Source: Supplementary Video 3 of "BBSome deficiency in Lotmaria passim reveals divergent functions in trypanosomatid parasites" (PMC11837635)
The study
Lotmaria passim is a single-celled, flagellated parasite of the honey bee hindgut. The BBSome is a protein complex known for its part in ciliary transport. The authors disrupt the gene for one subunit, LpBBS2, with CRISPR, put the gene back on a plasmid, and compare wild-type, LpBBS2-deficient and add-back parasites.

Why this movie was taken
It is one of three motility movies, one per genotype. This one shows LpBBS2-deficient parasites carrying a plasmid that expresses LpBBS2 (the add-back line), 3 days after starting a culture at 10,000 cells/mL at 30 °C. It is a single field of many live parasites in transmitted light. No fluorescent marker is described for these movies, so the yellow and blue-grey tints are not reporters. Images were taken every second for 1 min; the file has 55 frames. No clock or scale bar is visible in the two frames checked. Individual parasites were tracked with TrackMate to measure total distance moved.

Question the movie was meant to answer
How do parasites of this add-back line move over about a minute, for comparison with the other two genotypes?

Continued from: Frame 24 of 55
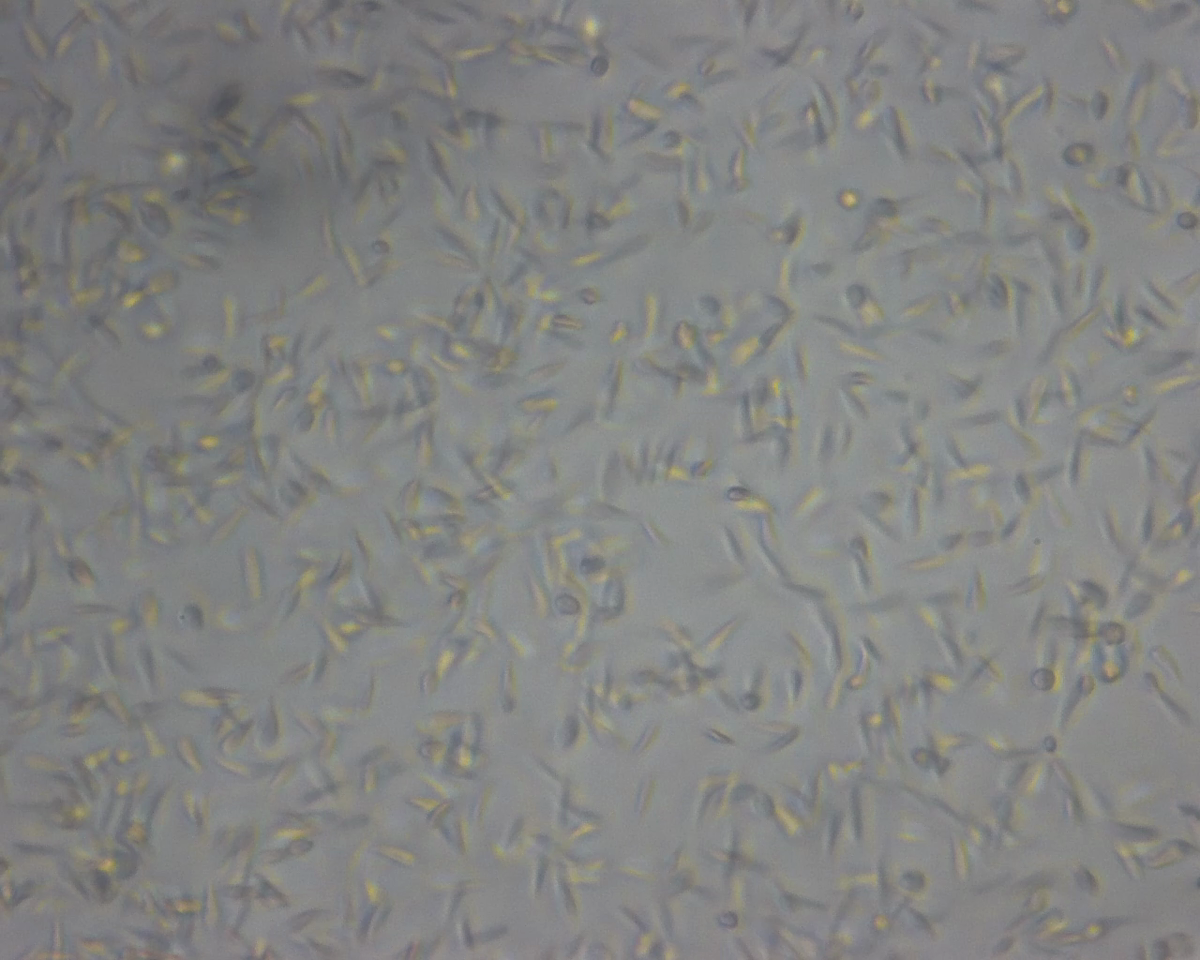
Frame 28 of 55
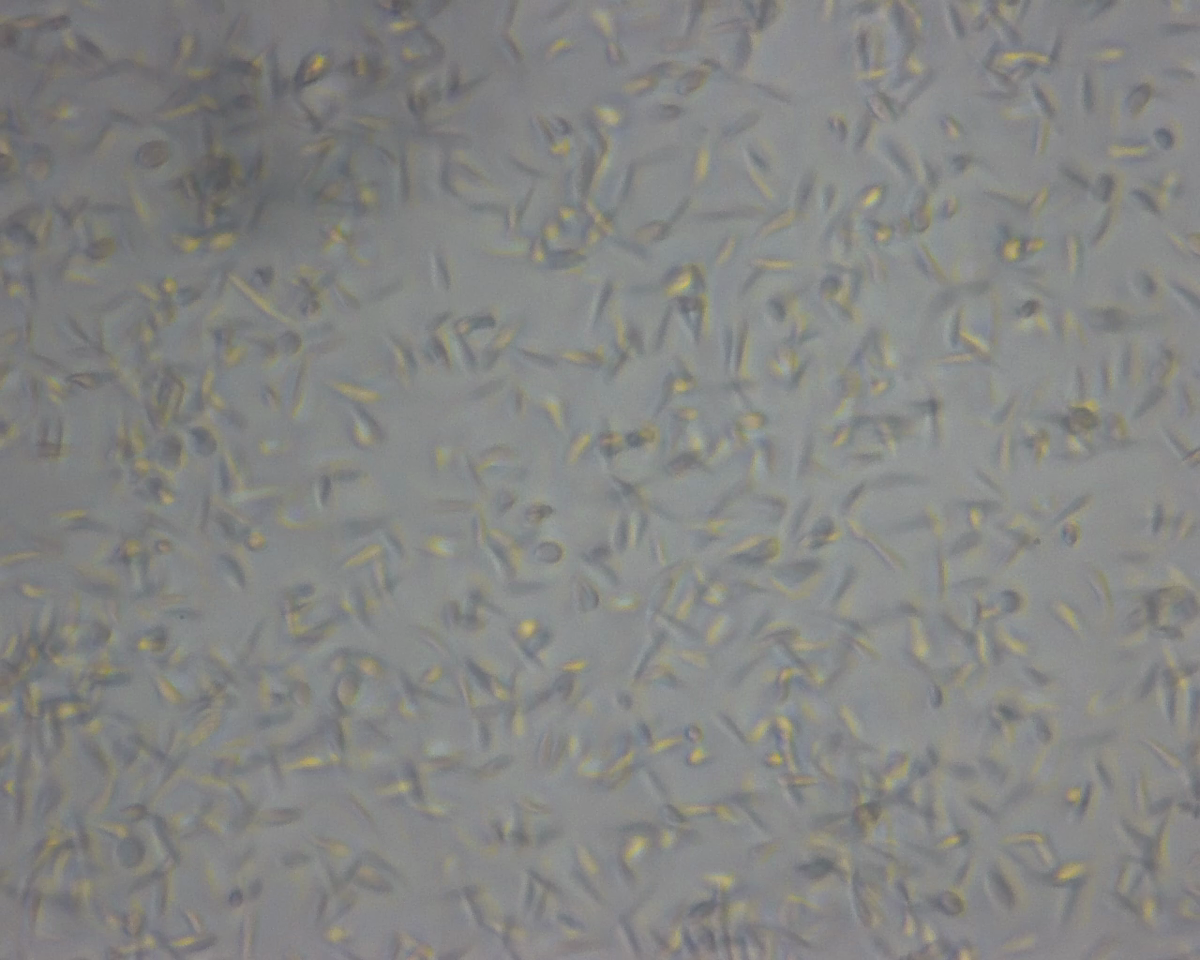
The add-back parasites are still swimming without visible slowing: spindles take new positions and headings at every one-second step. The wavy end-to-end chain is gone within a second, which supports chance alignment over linked cells.

A round cell near the knot can be followed throughout, first as a ring with a bright centre and finally as a dark disc. It creeps about two spindle lengths in four seconds, in uneven steps that keep roughly one heading and grow over the last two seconds. Random pushes alone should make it wander more, so weak flagellar beating or slow local flow now seems plausible. The round cell nearer the middle tests this: it moves the opposite way for two seconds, almost a spindle's length, then turns round and runs in much the same direction as the first. A current carrying both is therefore possible only for the last two seconds, and a steady one is excluded.

Even then, this creep is too slow and too directional to explain the spindles' reshuffling, which still points to flagellar swimming.

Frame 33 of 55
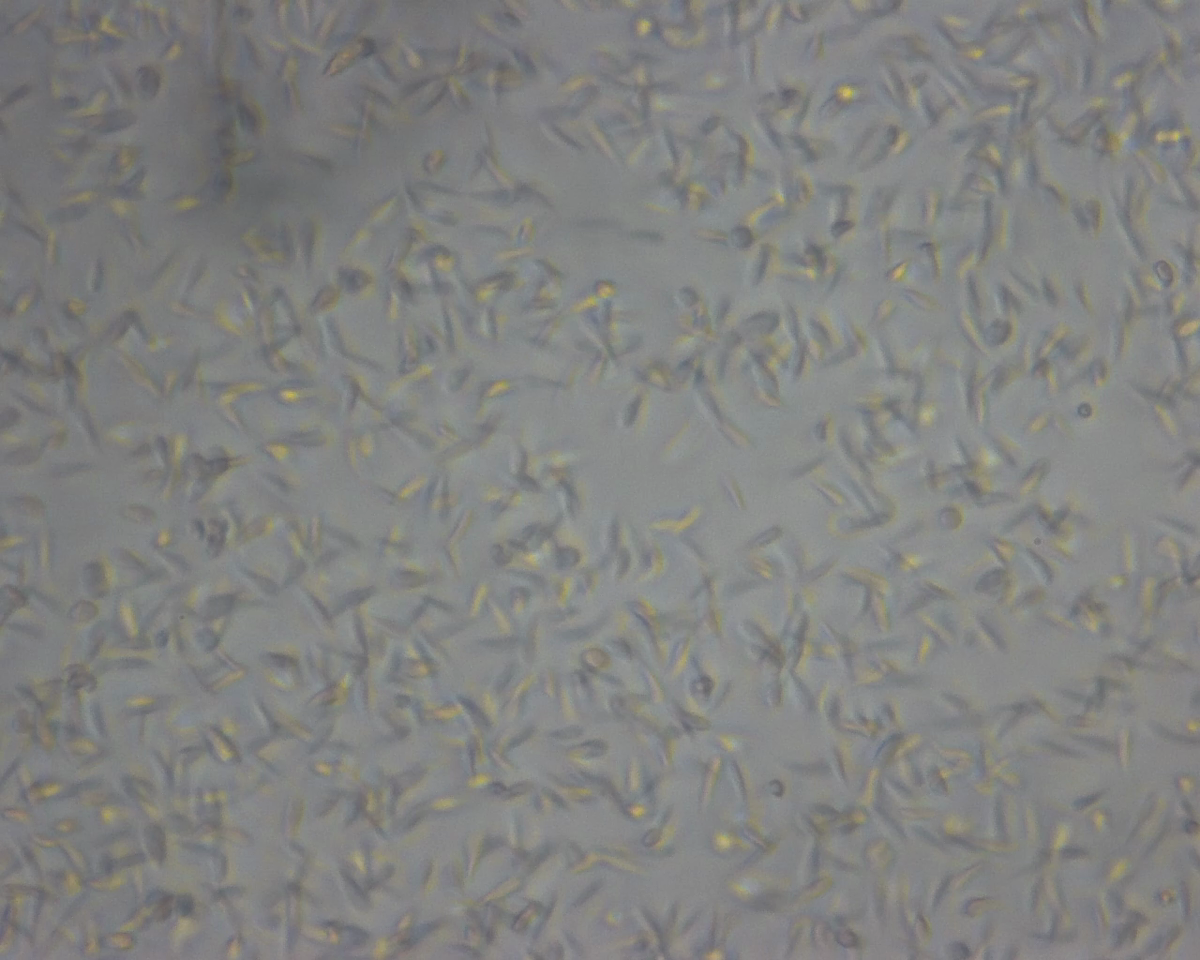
The add-back parasites keep swimming without visible slowing over these five seconds. Nearly every spindle is again in a new place and heading each second. Crowding stays temporary too: a dense knot and a star-like group appear together, then break up within one second, as expected if independently beating flagella carry cells past each other rather than adhesion holding them.

Several small, crisp rings, much narrower than a spindle is long, appear together two seconds in, and most cannot be found a second later. Such brief outlines fit spindles tipping until they are seen end-on, and are far too quick for rounding up and recovery. Larger round bodies are a separate group that persists. The one near the former knot keeps creeping, nearly three spindle lengths in five seconds on broadly the same heading, while a large disc far to the left moves only about half a spindle's length in three. Weak beating or a local current could carry the first, but no flow is shared across the field.

By the end, a broad patch near the middle holds few cells. Uneven swimming could leave such a gap by chance; local flow or movement through depth could also contribute.

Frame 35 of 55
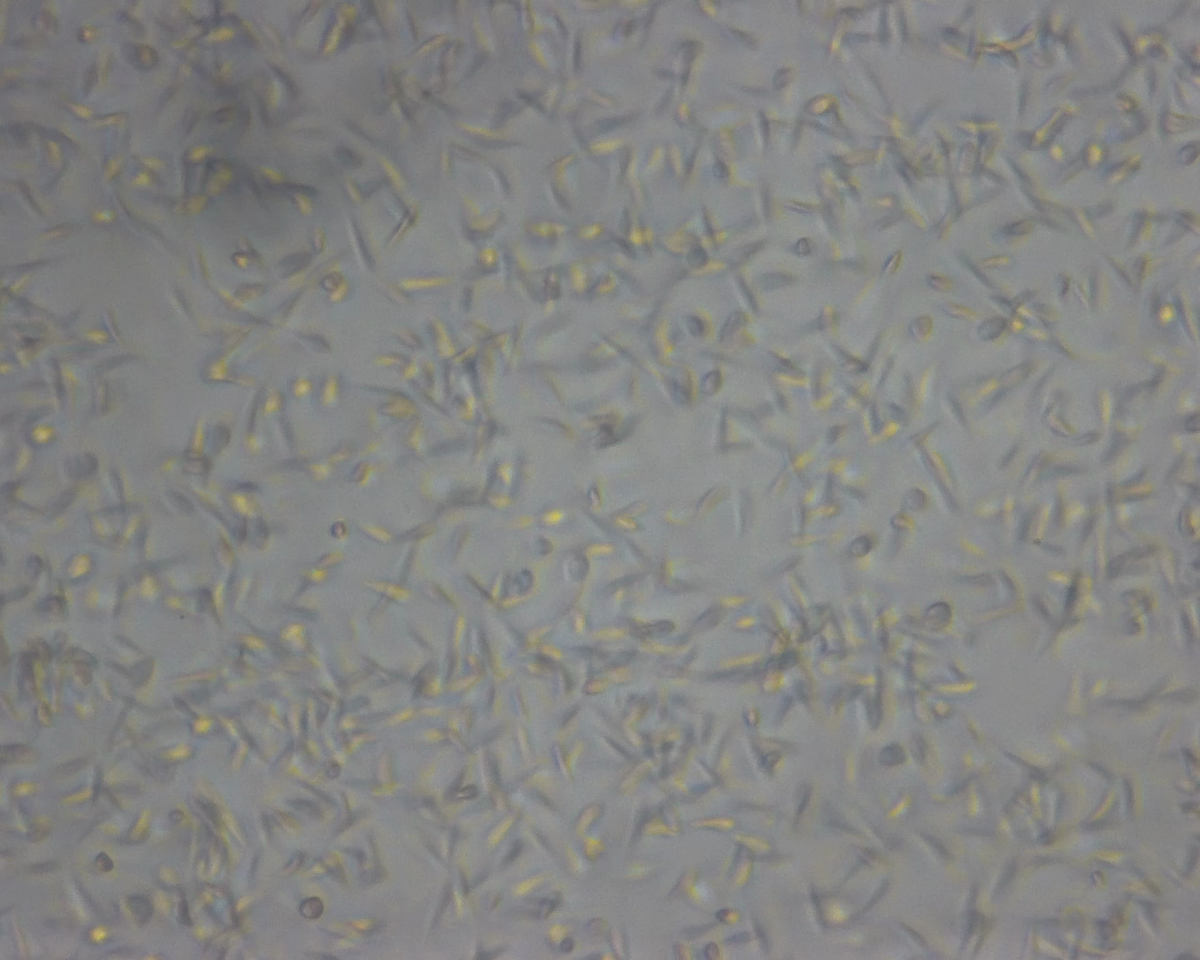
The add-back parasites keep swimming without visible slowing: most spindles again take new places and headings each second. The sparse patch near the middle shifts, then is partly crossed by cells while others open elsewhere, as expected from uneven swimming rather than a lasting barrier.

A small crowd of spindles right of the middle is different. It stays at about the same site in all three images, changing from a star to a loose knot to a broader group. Some crowding may therefore last longer than my earlier notes implied. A few attached cells or a rosette could hold the site, but its members cannot be matched, so ongoing exchange of swimmers is equally possible.

Two neighbouring round cells near the middle, if matched correctly, move less than a spindle's length per second. They move differently in the first step, then in roughly the same direction in the next. Local stirring by swimmers fits this better than steady drift, although weak beating remains possible.

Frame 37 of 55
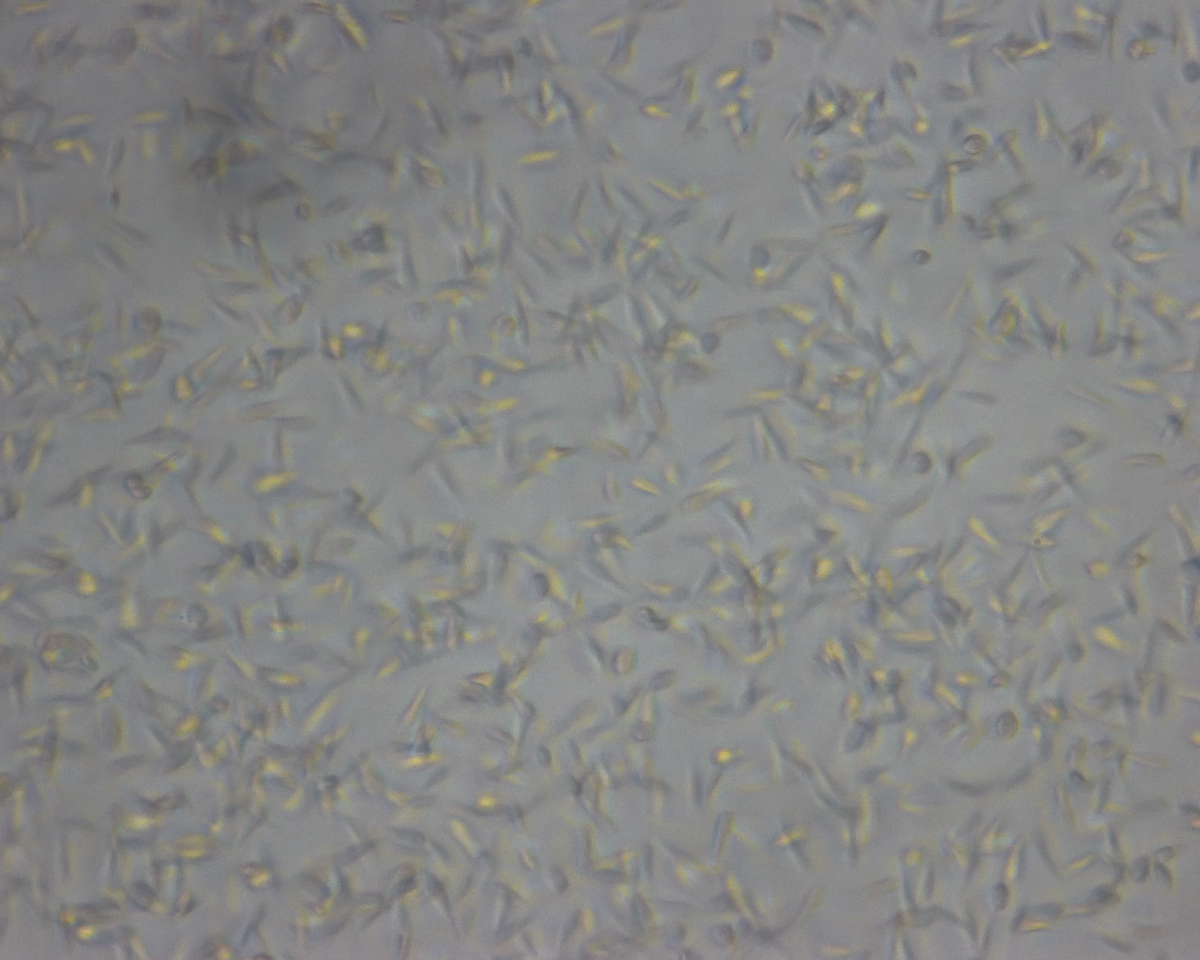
The add-back parasites keep swimming without visible slowing: spindles take new places and headings at both one-second steps. A dense band across the lower half thins within two seconds, and a clear lane opens through part of it, so independently swimming cells can disperse sizeable crowding, not just small knots.

The star-like crowd right of the middle, if it is the same group, is smaller and has shifted by nearly two spindle lengths in two seconds. Another crowd near the left edge also lasts, ending beside or as a broad oval body with several outlines inside. A few attached cells, a rosette or incompletely divided cells could hold such sites, but continued exchange of swimmers is not excluded and no separation is seen.

One of the two neighbouring round cells, if matched correctly, barely moves in the first second, then shifts less than a spindle's length in the next; its partner is lost. Such uneven creep fits local stirring or weak beating better than steady drift.

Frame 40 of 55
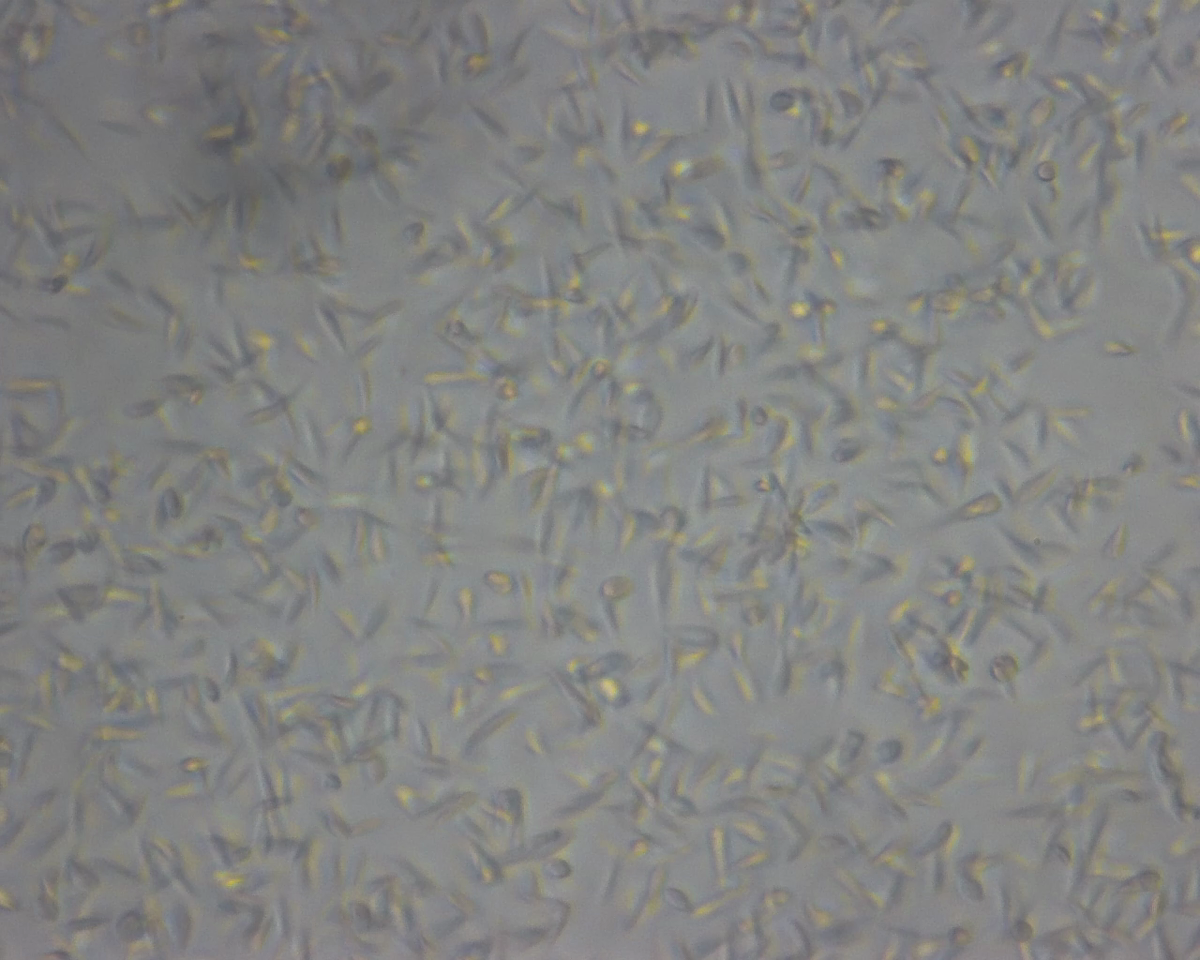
Most add-back parasites keep swimming without visible slowing, but one group now looks like a real assembly. A star-like crowd of spindles right of the middle, probably the one noted earlier, can be followed through all three seconds. It moves about half to two-thirds of a spindle's length per second, keeping nearly the same heading, and ends as a compact star with cells radiating outward. Spindles around it change places every second, so chance crossing is now less likely. This favours a small rosette, with the earlier view of crowding as mostly passing overlap too broad for this group. Wild-type *L. passim* is known to form rosettes, clusters with flagella toward the centre, in late stationary culture at 96 hours [PMC10939215], somewhat later than the three days here. Neither flagella nor the attachment can be seen in this star, and some members may exchange.

Its travel could reflect unbalanced flagellar thrust or slow local flow. Uniform drift fits poorly: an oval cell nearer the middle of the field moves most of a spindle's length partly the opposite way, then almost stalls. The broad body at the left edge cannot be followed securely.

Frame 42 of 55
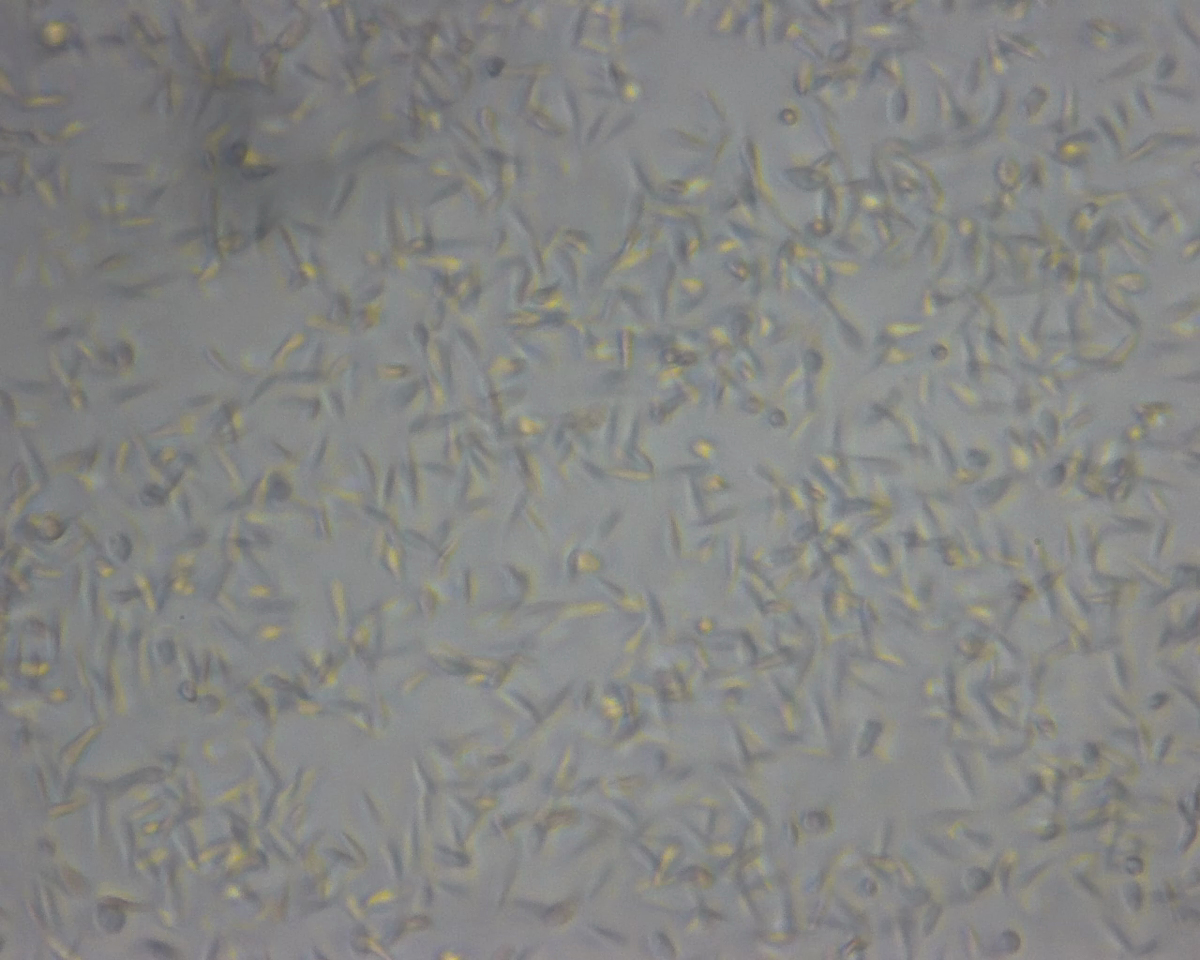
The likely rosette is holding together while the add-back parasites around it keep swimming without visible slowing. Its star of spindles moves up to half a spindle's length in each of the two seconds, keeping roughly one heading, while free spindles rearrange at every step. The star narrows to a tight bundle, then opens into a looser cluster, so its members may pivot about a shared attachment, though swimmers crossing over it could also change its outline. That persistence strengthens the rosette reading, but exchange of members is not excluded.

The oval, refractile cell near the middle moves about half a spindle's length per second, partly against the rosette's heading and with a turn between its two steps, which again argues against one shared flow. By contrast, a broad oval clump with several internal outlines appears for one image, then gives way to scattered small rounded cells, so not every compact group is a lasting assembly.

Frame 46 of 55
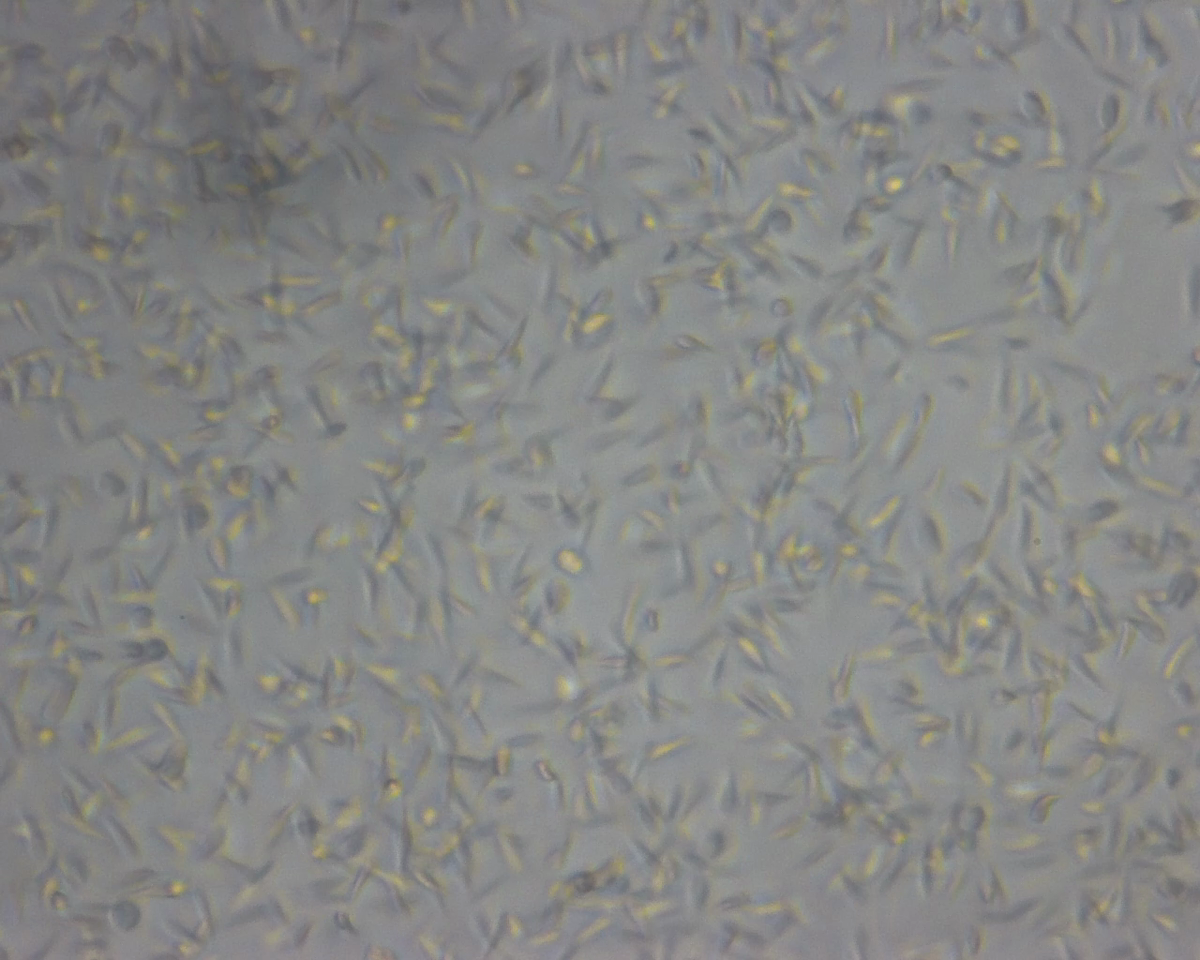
The add-back parasites are still swimming without visible slowing, but the likely rosette is now harder to recognise as one assembly. Its star is hard to identify after the first second. A compact knot then lies near its path and, if it is the same group, shifts about a spindle's length in the next second and less in the last, ending as a loose, elongated band. A rosette could give this view by tilting, shedding members or being crossed by swimmers, but successive chance crowds could too. My earlier rosette reading should therefore stay tentative.

Free spindles again take new positions and headings every second. A ring-like gathering beside the group appears for one image and is gone in the next, while broad clear spaces open among nearby cells by the end. Uneven, independent flagellar swimming explains this turnover, with movement through depth probably contributing. The oval, refractile cell near the middle does the reverse: it is found in every image, steps about half a spindle's length each second in changing directions, and ends only about that far from where it began. Its centre switches between bright and dark, so it also bobs or tilts. This wandering in place fits jostling by swimmers, not drift.

